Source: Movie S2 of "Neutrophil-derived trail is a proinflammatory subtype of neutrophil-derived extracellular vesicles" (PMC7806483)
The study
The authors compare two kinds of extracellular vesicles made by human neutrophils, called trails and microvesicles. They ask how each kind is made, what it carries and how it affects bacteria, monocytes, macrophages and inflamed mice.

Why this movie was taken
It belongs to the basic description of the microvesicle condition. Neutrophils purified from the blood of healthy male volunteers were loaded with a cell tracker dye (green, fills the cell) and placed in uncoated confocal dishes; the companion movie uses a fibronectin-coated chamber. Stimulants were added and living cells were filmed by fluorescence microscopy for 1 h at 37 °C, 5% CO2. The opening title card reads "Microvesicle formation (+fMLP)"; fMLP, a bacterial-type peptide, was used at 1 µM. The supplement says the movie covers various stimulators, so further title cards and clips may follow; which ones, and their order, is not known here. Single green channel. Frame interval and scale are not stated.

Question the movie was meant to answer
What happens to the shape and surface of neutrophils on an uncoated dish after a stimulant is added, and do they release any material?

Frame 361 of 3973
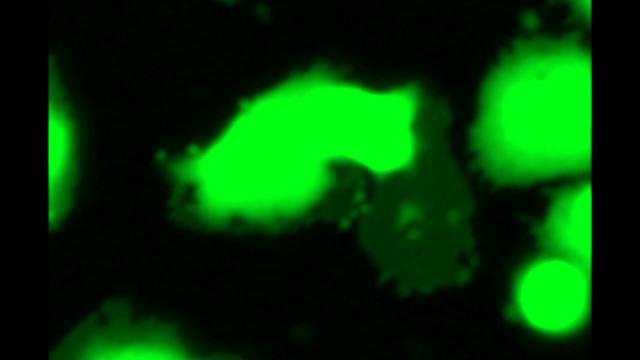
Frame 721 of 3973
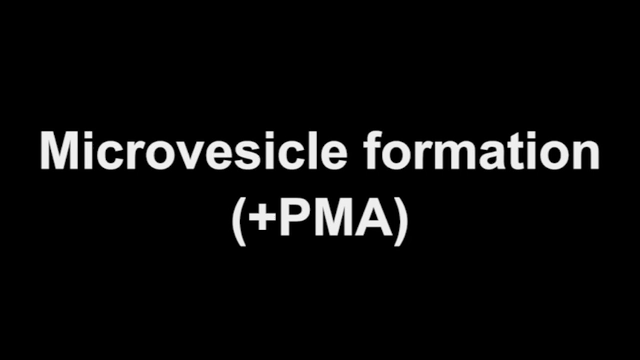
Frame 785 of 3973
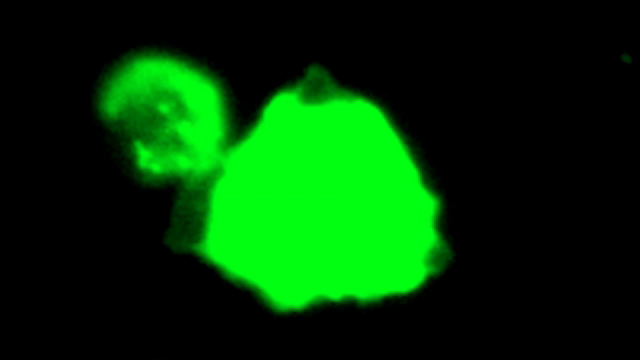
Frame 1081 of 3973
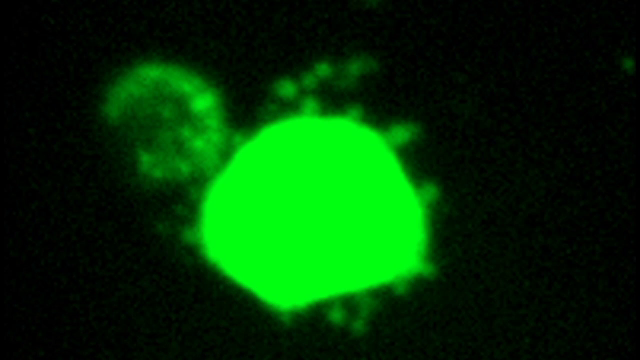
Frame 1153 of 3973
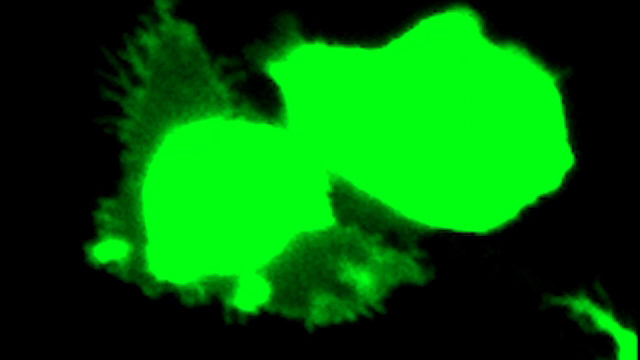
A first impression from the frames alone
Outgrowth without contraction and contract-and-bulge behaviour segregate with recording format. Seen: in the fMLP, TNFα and C5a clips the image is cropped by dark side margins and the background is black and nearly noise-free. In exactly these clips the cell body stays almost stationary while thin or stalked processes grow from its edge. The other eight clips fill the width and most have a visible, changing background; in nearly all of them bodies shrink, smooth, round or bulge. Inference: the two behaviours could reflect imaging session, donor, cell age, light dose or zoom as much as stimulus. fMLP and C5a share Gi-coupled signalling, but TNFα does not, so receptor class alone does not explain the grouping. With about one main cell per clip, this could also be chance.

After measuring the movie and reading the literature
Video format only loosely matches neutrophil behaviour
Three of eleven clips (fMLP, TNFα, C5a) were prepared in a different video format, and their three main cells retract little, but growth of processes is not confined to them: the PMA cell, filmed in the other format, also grows many beaded outgrowths, so stimulus and recording batch cannot be told apart here.

Tests this idea needs most, an unstimulated control and many cells filmed at known, equal light dose, cannot be run: the movie shows one main cell for each of 11 stimuli and gives no metadata.

The first reader proposed that outgrowth without contraction belongs to three clips recorded in one format, and contraction with bulging to the rest. The format difference is real: 3 of 11 clips (fMLP, TNFα, C5a) share margins, a steady dark background and no repeated frames.

Outgrowth is not exclusive to them. The PMA cell, full width, grows chains of beads, and Figure 1A marks it with about 13 arrowheads against 6-11 on the boxed cells. S100B and IL-4 cells grow smaller processes. Newly covered area does not separate formats (p 0.61). Against this, an automatic count of thin processes favours the boxed clips at two of three thresholds (p 0.024, 0.042, 0.26); it misses the wide PMA beads, and entering 13 for PMA weakens the result to p about 0.09. A loose enrichment of thin stalks in the boxed clips therefore remains possible.

Less retraction is seen at one brightness threshold, where all three boxed cells lose less area than all eight others (p 0.006), but by 0.005, and it fades at two lower thresholds (p 0.067, 0.19). Rounding occurs in five of eight full-width clips and none of three boxed. The saturated core does not shrink in S100B, IL-4 or HMGB1, and centre shifts are similar, so 'nearly all shrink' is too strong.

In companion movie S1 the boxed clips are fMLP, C5a, TNFα and PMA, exactly the Figure 1A set; the three boxed stimuli of S2 all recur (chance 0.024). Format thus follows stimulus, most simply because these clips were recorded or edited as a batch, which is inferred. Time stamps suggest a 20-second base for the three and 8 seconds for PMA. S1 cannot test the behaviour, because there cells migrate on fibronectin.

The reader was right that batch and stimulus are confounded, and the paper's passages, Figure 1, Figure S1 and movie legends offer no way to separate them. Light is a known confound for contractility in fibroblasts, but its role here is untested. What stays is a caution: clips of different stimuli in this movie should not be compared as if filmed alike. It is not evidence for two neutrophil behaviours.

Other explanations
Contributors, not exclusive.
1. Stimulus-specific response (about 0.3). For: format is confounded with stimulus; PMA beads look wider than the thin stalks of fMLP, TNFα and C5a. Against: one cell each, no control; neighbours within a field differ, for example the TNFα cell at lower right already bears processes in the first frame.
2. Light dose or other session conditions (about 0.2). For: different inferred interval; rounding in 5 of 8. Against: HMGB1, IL-4 and S100B cores do not shrink; dim objects fade in both formats (fMLP sheet 70>51; PMA neighbour 187>105, raw values under changing display). Untestable without metadata.
3. Selection or chance (about 0.5). For: fMLP, C5a, TNFα and PMA are the displayed examples in Figure 1A, so process-bearing cells may have been picked. Selection is inferred.
4. Display scaling. Clipped black background and changing contrast in full-width clips make faint edges threshold-dependent. It cannot create the PMA beads.
5. Boxed format means motionless cells: contradicted in S1, where boxed fMLP, C5a and PMA cells move 1.2-1.6 diameters. The surface differs, so this shows only that the format is not sufficient. The boxed TNFα track there merges with another cell and is not used.

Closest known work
Nearest opened: PMC7806483 (source), same cells and outgrowths; it makes no format or retraction comparison.
PMC5504967 (opened, passages): neutrophils on fibronectin differ in shape with fMLP, LPS and PMA; thread-like extensions with cytochalasin D. Same: stimulus-dependent shape. Differs: fixed cells, coated surface, no batch question.
PMC7014225 (opened, passages): cytonemes form in 10-20 min and are shed; LPS, fMLP and PMA are said not to initiate them. Same: timescale. Differs: inducers and definition.
PMC4686977 (opened, passages): fluorescence light relaxes fibroblast forces within seconds, shape changes not seen for 15-30 min. Same: light as a confound. Differs: cell type, relaxation, wavelength.
PMC8718804 (not opened, abstract only): blue light and PC3 motility.
Left as new: only the format-by-stimulus confound in this paper's movies, which is about presentation, not biology.

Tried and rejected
A thin-process score within 40 px of the saturated core missed the visible fMLP and TNFα processes; replaced by whole-cell gain and loss, which detects fMLP, TNFα and PMA outgrowth but also bulging and display brightening (HMGB1, LPS, IFNγ). The process counter of a check finds fMLP, TNFα and C5a but fails on PMA's wide beads at 883-911, and counts older fringe in TGFβ, so its p values are weak in both directions. My earlier statement that PMA grows 'at least as many' processes is withdrawn as a measured claim: arrowheads support it (about 13 against 6-11), the counter does not (5 against 6-16). The claim that S1 boxed TNFα migrates 1.46 diameters is withdrawn (merged cells). Grid test uninformative; one script returned nothing. Neighbouring cells were viewed but not scored.

